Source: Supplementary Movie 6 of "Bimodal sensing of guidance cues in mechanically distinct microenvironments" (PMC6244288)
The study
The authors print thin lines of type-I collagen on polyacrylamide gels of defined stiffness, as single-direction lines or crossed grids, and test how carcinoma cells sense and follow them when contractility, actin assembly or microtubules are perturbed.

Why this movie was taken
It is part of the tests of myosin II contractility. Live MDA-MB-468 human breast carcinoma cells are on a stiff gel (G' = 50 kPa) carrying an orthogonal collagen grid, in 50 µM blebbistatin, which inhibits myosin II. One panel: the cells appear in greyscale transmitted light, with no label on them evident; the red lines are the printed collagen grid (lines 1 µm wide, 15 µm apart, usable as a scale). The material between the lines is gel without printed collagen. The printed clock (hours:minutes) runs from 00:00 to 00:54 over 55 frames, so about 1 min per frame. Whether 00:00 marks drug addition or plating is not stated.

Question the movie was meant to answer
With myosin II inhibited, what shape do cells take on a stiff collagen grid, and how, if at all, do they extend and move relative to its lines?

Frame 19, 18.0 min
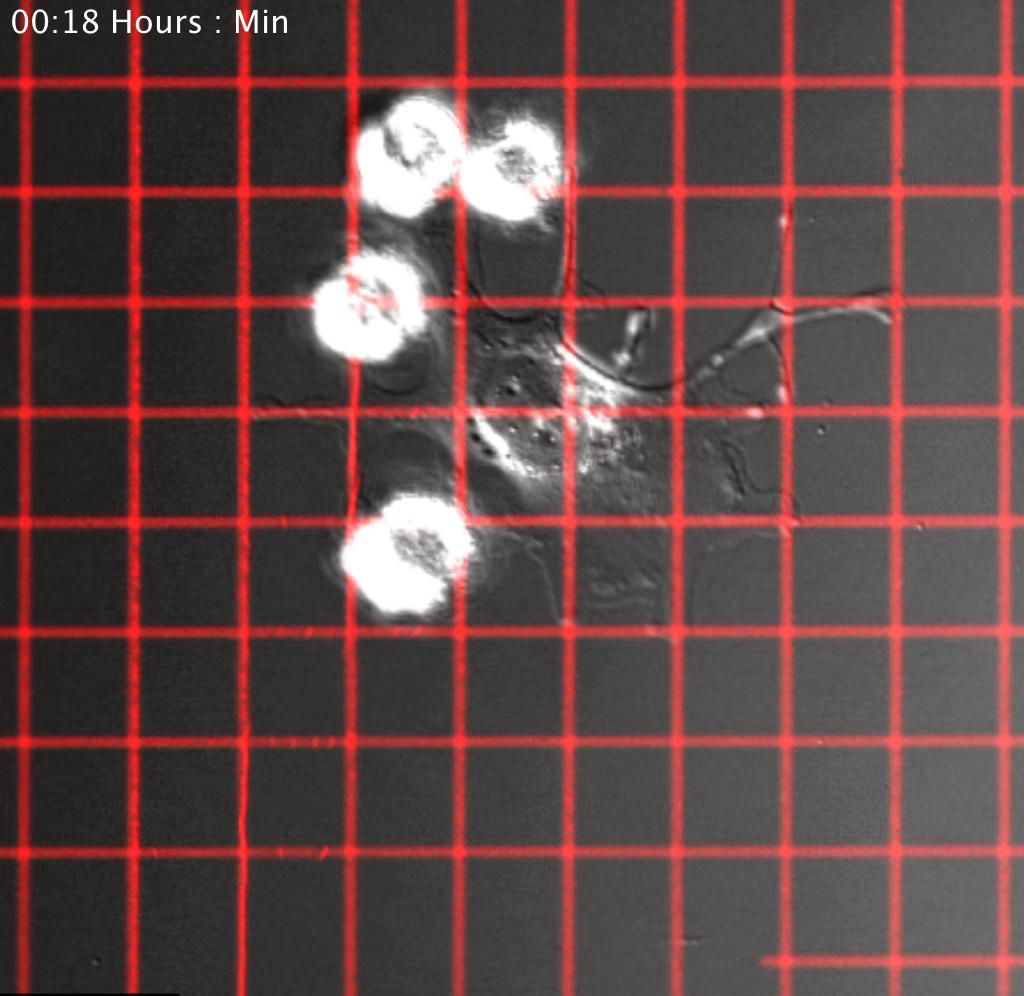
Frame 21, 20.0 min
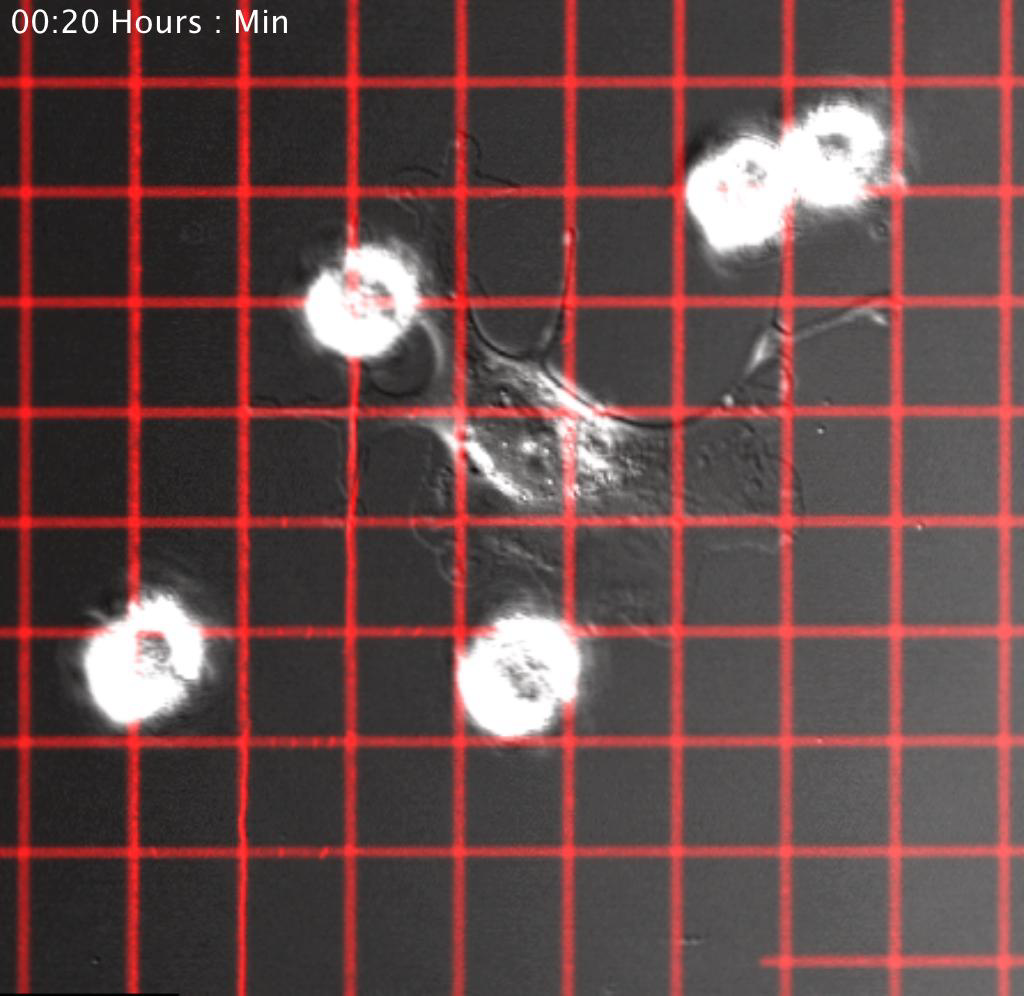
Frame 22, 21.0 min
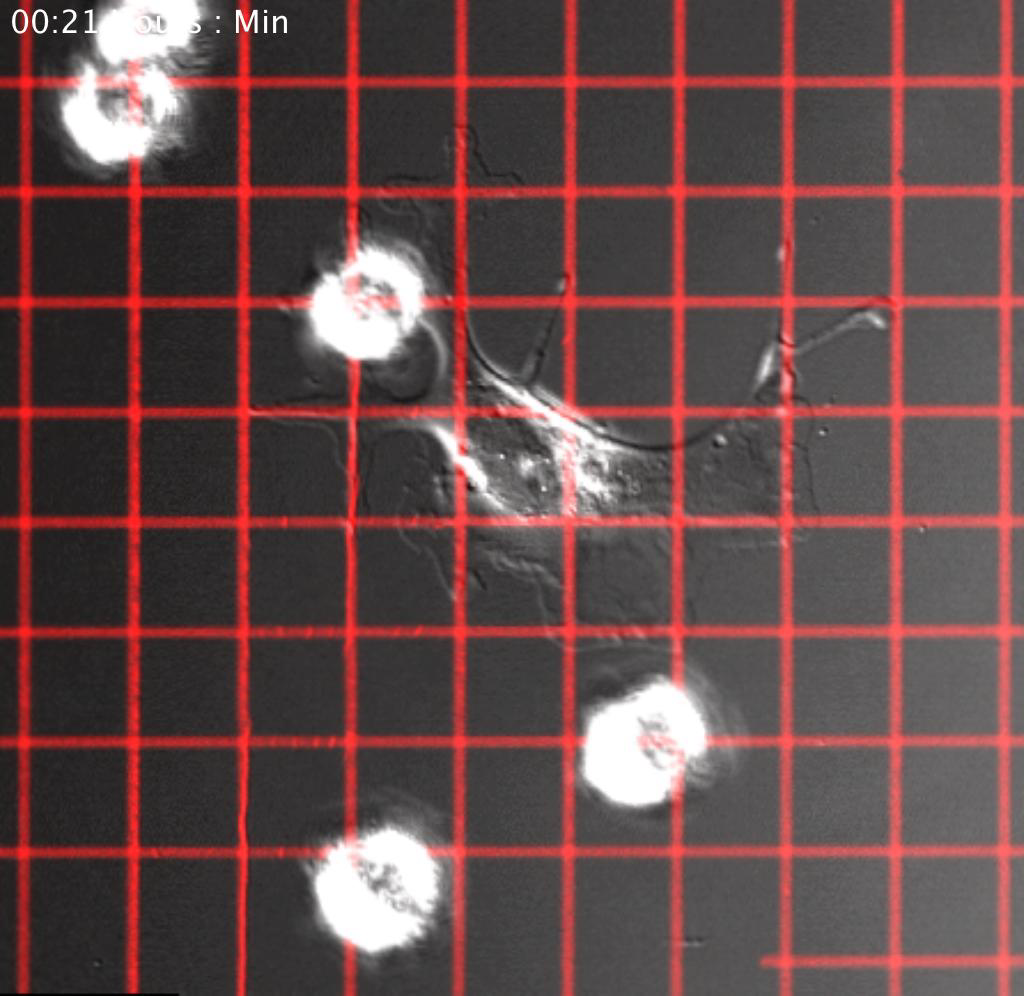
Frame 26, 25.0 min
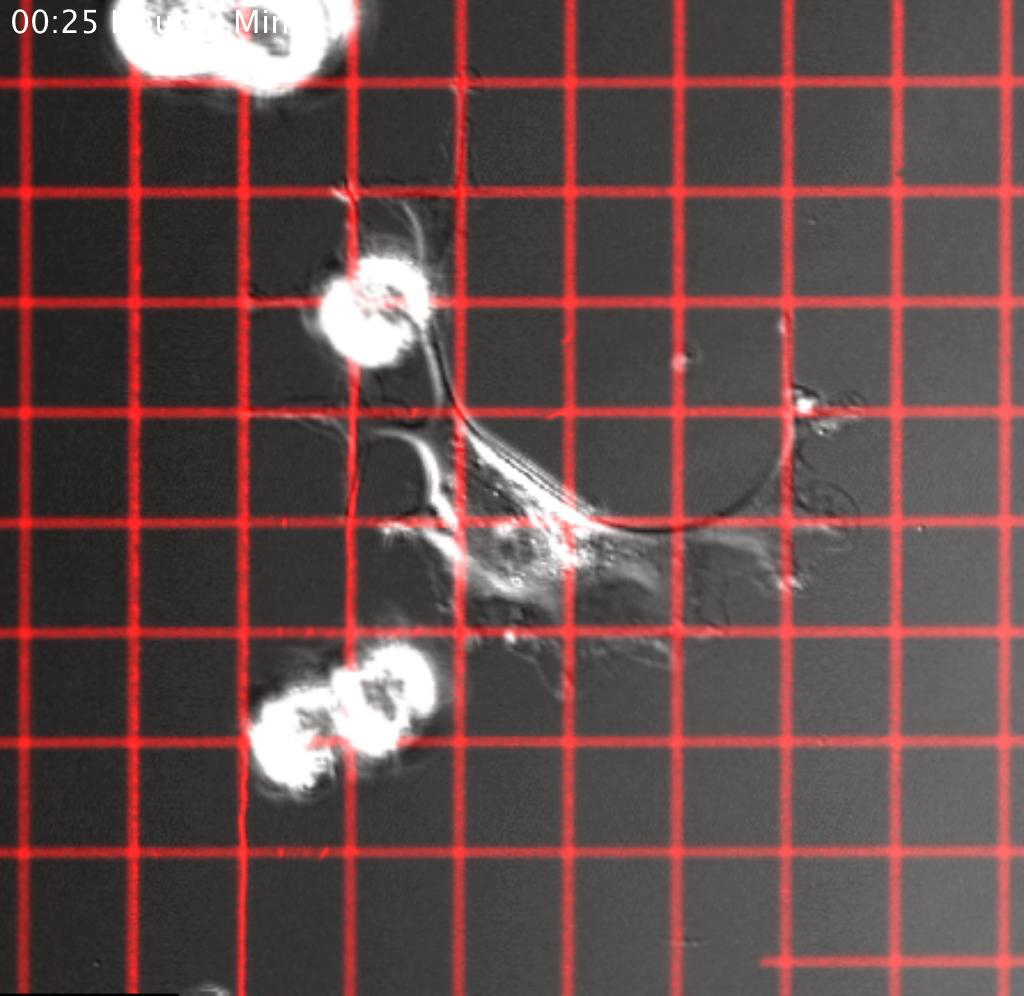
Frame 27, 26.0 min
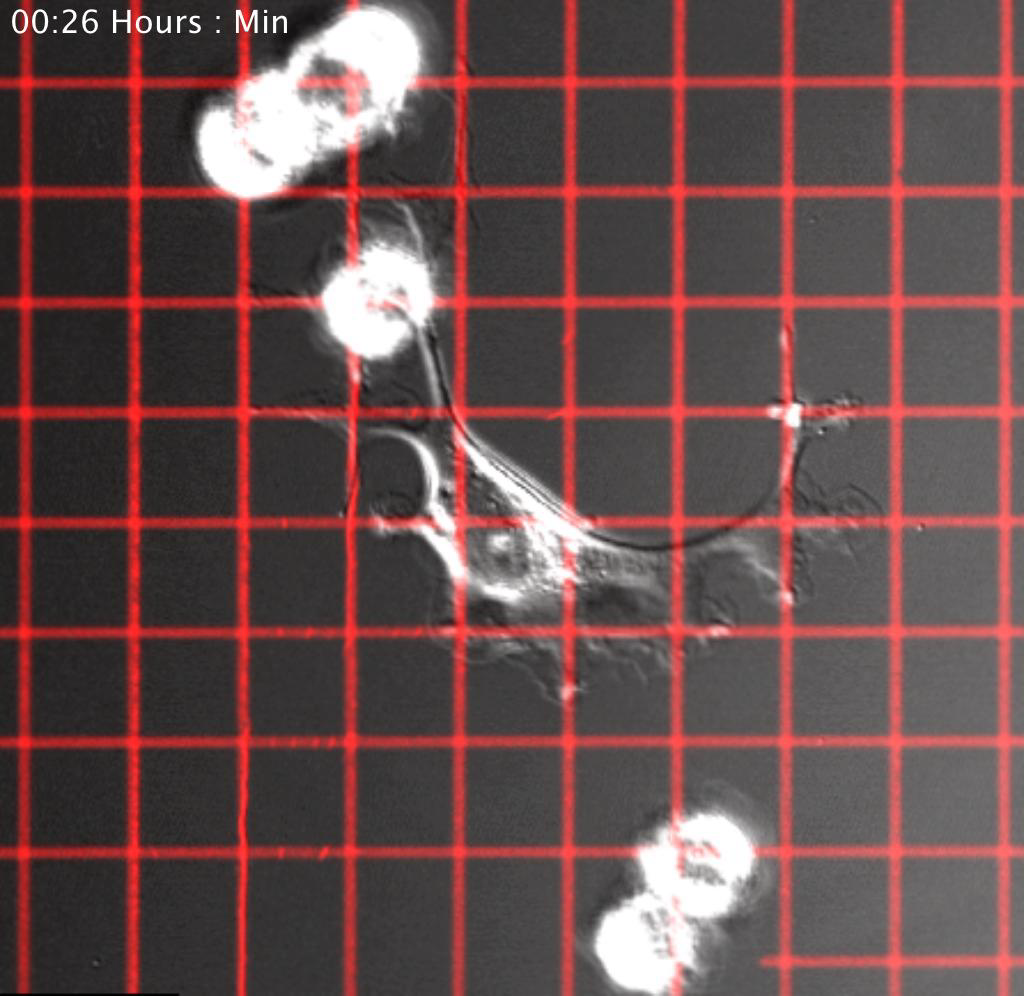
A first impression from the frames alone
Fast, persistent migration by a branched cell in blebbistatin, paid for by a very long tail. Frames show the nuclear region moving at roughly 2 µm/min for many minutes and ending about 65 µm from its start, while a tail of about 80 µm stays held. Known: myosin II normally helps detach the rear, and long unretracted tails are common when it is inhibited. The unusual part is sustained, fast body transport across both collagen axes in a cell without one dominant arm. Inference: front growth plus serial anchor loss may be enough to move the body, with little rear contraction. Only one cell is shown and drug efficacy is not measured.

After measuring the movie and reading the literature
One blebbistatin-treated cell runs, trailing a long tail
One breast cancer cell treated with a drug that blocks its contractile motor crept for about 15 minutes, lost its upper right arms and then moved steadily for over half an hour with a long tail stretched behind it, a motility that the authors' own movie caption already announces.

What cannot be tested comes first: this is 1 cell, with no force, phospho-myosin or drug-activity readout and no second movie of the same condition. The cause of its movement is therefore untested.

The event itself is real. Tracking the nucleus through all 55 frames gives 67.8 µm of net displacement, 60.8 µm of it in the last 37 minutes, at 1.64 µm/min with a net-to-path ratio of 0.95. Speed is about 2.2 µm/min in frames 20-28 and 1.4-1.5 late on. The grid does not drift and no frames repeat. A tail of about 86 µm by hand trace remains. It is not simply held: its tip slides back roughly 10 µm, side branches detach, and a rounded cell covers part of it.

The run has a clear beginning. For about 15 minutes the nucleus creeps at under 0.5 µm/min net while thin lamellae fill the lower squares. In frames 14-23 three upper arms bow, lift and come away, and nuclear speed rises about fourfold to a peak of 2.9 µm/min. The cell then has a broad crescent front, so it is not without polarity. I infer that front growth plus anchor loss moves the body. Three observations count against a stronger claim. The arms look taut, so some tension remains. Later shortening of the right arm, around frames 40-43, gives no comparable burst. A rounded cell lands on the upper-left arms just as the run begins.

Other movies give mixed support. None of five DMSO cells on the stiff grid runs, with a best 12-minute speed of 0.2 µm/min, but several are still attaching and are weak controls. Blebbistatin plus nocodazole shows bursts of 1.5 µm/min with persistence 0.29; blebbistatin on the soft grid reaches only 0.41 µm/min. A sustained run with a long tail repeats in neither.

The source paper already names the phenomenon: this movie's caption says 'profound motility along and across' the grid, and the text speaks of dendritic-directed migration. The figures I viewed measure spreading, curvature, nuclear shape and edge oscillation rather than speed; other main figures were not opened. Its blebbistatin kymograph on a stiff grid shows a body that stays put for three hours, so the run is one outcome among several. What is left is a single coincidence in time between arm loss and body movement, a modest hypothesis.

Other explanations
1. Residual or partly photo-inactivated myosin II drives it (about 20%). For: taut curved edges, arm retraction, acceleration with release. Against: long unretracted tail, branched shape, and blebbistatin cells as a population with R/d near the lower limit on stiff grids (Fig. 2f,g). Not testable here.
2. Touch by a rounded cell triggers movement away (about 15%). For: it reaches the upper-left arms at frames 14-15, stays to frame 55 on the tail, and the run begins at frames 14-18 heading away. Against: the lower front was spreading from frame 7, and the first arms lost are on the far side from the contact. It could also help anchor the tail.
3. Wrong printed clock (under 5%). Methods mention 2-min brightfield imaging on one microscope; a true 2-min interval would halve the speeds but leave displacement and persistence.
4. Stage drift or flow (under 2%). Fine printed-line relief stays in place in the transmitted image, by eye; floating cells jump in many directions.

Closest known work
Nearest opened paper: PMC6244288 (source paper, opened). Same cells, drug, grid and movie, with motility along and across lines claimed. Left over: numbers for speed, persistence and tail length, and the timing of arm loss against body movement, in one cell.
Not opened, abstract openings only: PMC8391736, NM II isoform knockouts in which invaginated arcs persist on structured substrates without NM IIA contractility; similar edges, concerns shape rather than migration. PMC5863766, front-driven versus rear-driven starts of migration; same question, different cue. PMC6863396, rear retraction through membrane tension and RhoA-ROCK; active contraction instead. PMC9982589, actin coupling of protrusive tips to the nucleus on 1D fibres; possible mechanism, different perturbation.
Long tails, and sometimes faster movement, under myosin II inhibition are established general knowledge from memory; I did not retrieve an original paper for it.

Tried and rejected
Overlay drift and frame duplication rejected. Tracker error rejected for the main movie: overlays stay on the nucleus and coarser sampling keeps the speed. The same tracker finds no run in five DMSO cells but finds bursts in Movie 7, so it discriminates; NCC fell to 0.64 in Movies 3 and 7, so those tracks are approximate. The DMSO cells are weak controls: several are still attaching or rounded. A front-edge kymograph is contaminated by floating cells and was used only qualitatively. Arm release was scored by eye, not blind. Tail length was traced by hand because a rounded cell covers part of it. Searches returned mostly unrelated papers, so lack of a hit is weak evidence.

